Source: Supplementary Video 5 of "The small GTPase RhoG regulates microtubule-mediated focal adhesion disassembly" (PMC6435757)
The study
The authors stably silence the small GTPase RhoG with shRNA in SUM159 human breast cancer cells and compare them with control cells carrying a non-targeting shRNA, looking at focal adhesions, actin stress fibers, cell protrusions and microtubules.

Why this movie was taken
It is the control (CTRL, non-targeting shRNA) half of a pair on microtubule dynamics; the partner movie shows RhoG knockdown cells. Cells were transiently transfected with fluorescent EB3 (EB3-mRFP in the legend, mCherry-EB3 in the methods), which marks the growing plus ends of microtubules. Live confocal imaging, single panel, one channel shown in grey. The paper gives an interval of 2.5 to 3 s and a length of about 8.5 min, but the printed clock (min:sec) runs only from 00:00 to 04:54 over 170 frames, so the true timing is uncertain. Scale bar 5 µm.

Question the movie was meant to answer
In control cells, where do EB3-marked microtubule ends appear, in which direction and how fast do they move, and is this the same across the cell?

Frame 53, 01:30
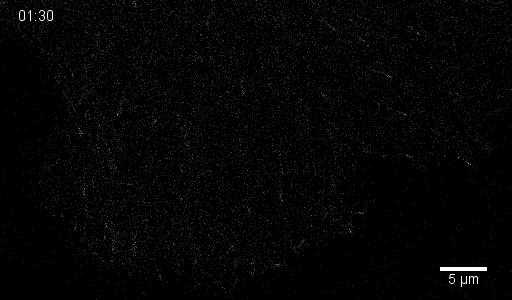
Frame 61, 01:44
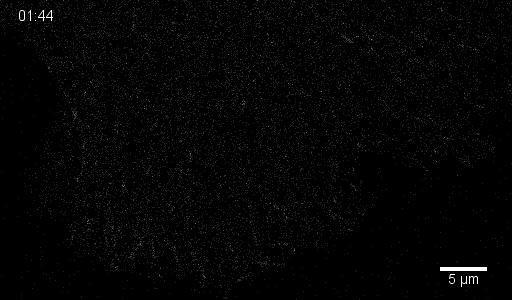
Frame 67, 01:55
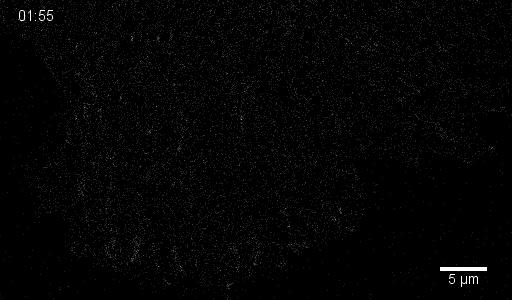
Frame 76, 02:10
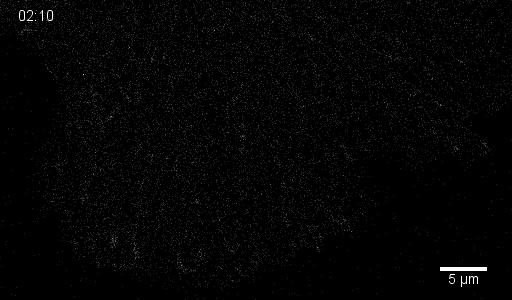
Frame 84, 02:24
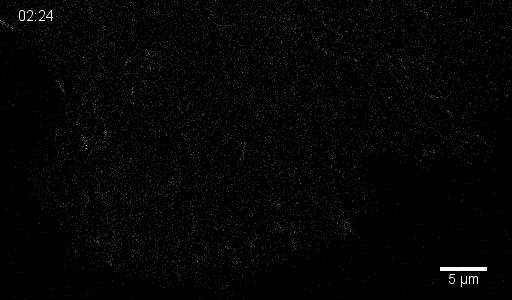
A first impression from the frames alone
Slow ends at the margin keep EB3 streaks as long as, and apparently broader than, those on fast interior ends. Seen: marginal streaks advance only about 0.02-0.07 µm/s by the clock, yet remain about 1-2 µm long, and several near-flank patches at 01:55-01:56 and 02:10 look wider than interior streaks. Established: EB comet length depends on growth speed, so an end growing three to four times slower should carry a clearly shorter comet unless its lattice matures more slowly. Inference: a marginal streak is probably not one slowed end. It could be several ends side by side, rapid successive arrivals, or EB3 held by another route such as cortical partners or slowly maturing lattice. This bears on what the measured marginal slowing means.

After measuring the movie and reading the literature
Slow edge microtubule tips have shorter EB3 streaks
In this one control cell, averaging shows that slow microtubule tips at the edge carry shorter EB3 streaks than fast inner ones, as expected; two fixed bright spots near the edge hold about twice one tip's EB3, for a reason this movie cannot settle.

What cannot be tested comes first. There is one control cell, one channel and uncertain timing, so why some edge spots are bright cannot be decided here. Background removal also fails for near-stationary long streaks lasting 120 frames: injected at 1.14 um they read 0.83 um, just like the real edge. The raw averages limit this, since such streaks would read 1.53 um raw and the real edge reads 0.97; a minority could still be missed.

EB3 marks young lattice behind a growing microtubule tip, so slow ends should have short streaks. The first reader saw slow marginal ends with streaks as long as, and broader than, interior ones.

The slowing is seen: 0.113 um per frame within 3 um of the edge, 0.192 beyond 6 um. The paper plots mean speeds in the same direction.

Equal length is not seen on average. Streaks measure 0.82 um at the edge (860 linked groups) and 1.14 um inside (736 groups), and the edge is shorter in 12 of 12 sector-by-time blocks. A correlation needing no tracking agrees, and injected comets show that the method separates long from short at the slow edge when ends move on. Width hardly differs (0.45 vs 0.43 um). The knockdown cell shows a smaller, uneven fall. Against this, the gap is smaller in the reader's frames (0.86 vs 1.08 um) and nearly absent in two blocks at the lower left and lobe front. Raw averages are close (0.97 vs 1.16 um) with a longer fitted tail at the edge. So the reader's impression had a basis, but it is not the general rule in this cell. Proportional shortening is not shown either: the outermost decay falls more than speed.

Bright fixed sites exist, but fewer than I first wrote. With matched boxes, 2 of 5 (A and B) hold about two comets' worth of EB3, reaching that level in 4 of 8 windows each, against 0 of 240 interior windows. The U-shaped group fails. Kymographs show tracks entering A and B. Several ends overlapping is the simplest reading, but this is inference: ends were not resolved or counted, and EB3 held by adhesion or cortical partners remains open.

The nearest known work is EB-3 length following growth velocity in HT1080 cells, with linear scaling for EB1. Slow, tethered ends in the 3 um margin near adhesions are also known. What is left is one more cell obeying the rule, and two unexplained bright sites. The source paper reports speed only.

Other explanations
(a) Slower lattice maturation keeps single marginal comets long: contradicted on average; very long-lived streaks only partly tested; 7%. (b) At A and B, EB3 held by adhesion or cortical partners or on older lattice: fits the lasting ridges (static ridge 1.2 and 3.3 grey levels), untested for want of a second channel; 35% for these two sites. (c) Photon noise and blur alone set the length: true of single frames, but averages separate 1.14 from 0.68 um. (d) Static ridges and the edge gradient lengthen raw streaks: supported (checks vs 17). (e) Saturation or repeated frames: none found in the regions checked; codec blocks are visible at the cell edge, and their effect on the outermost pixels was not tested.

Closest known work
Nearest: PMC8606533 (opened), EB-3 comet length correlates positively with growth velocity in HT1080 cells. Same rule; here it appears along edge distance in one SUM159 cell, which is all that is left as new. PMC13322201 (opened): EB1 length linear with growth rate in interphase. PMC4995097 (opened): EB3-mRFP ends almost 2.5 times slower in the 3 um margin of HeLa cells, tethered at cortical complexes near adhesions; comet shape not seen in passages read. PMC1971230 (opened): ends dwell minutes at the myoblast cortex. PMC3404095 (opened): mixed fast and slow growth at the U2-OS periphery. Passages, not whole papers, were read.

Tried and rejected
Single-frame lengths (noise). Raw averages as sole evidence (static ridges). The U-shaped patch as a multi-end site: failed with matched boxes. 'Only a few marginal streaks belong to patches': wrong, the six regions hold 23% of edge detections, 28% in frames 53-103. Patch-region dynamic streaks are not clearly longer or wider (0.88 [0.81-0.95] and 0.46 um). Patch A falls to 700-1,700 after frame 77 in its other box, so surplus there is not constant. The right corner and far-right tip could not be box-matched because they run obliquely. Absolute times not claimed: clock and stated interval disagree.

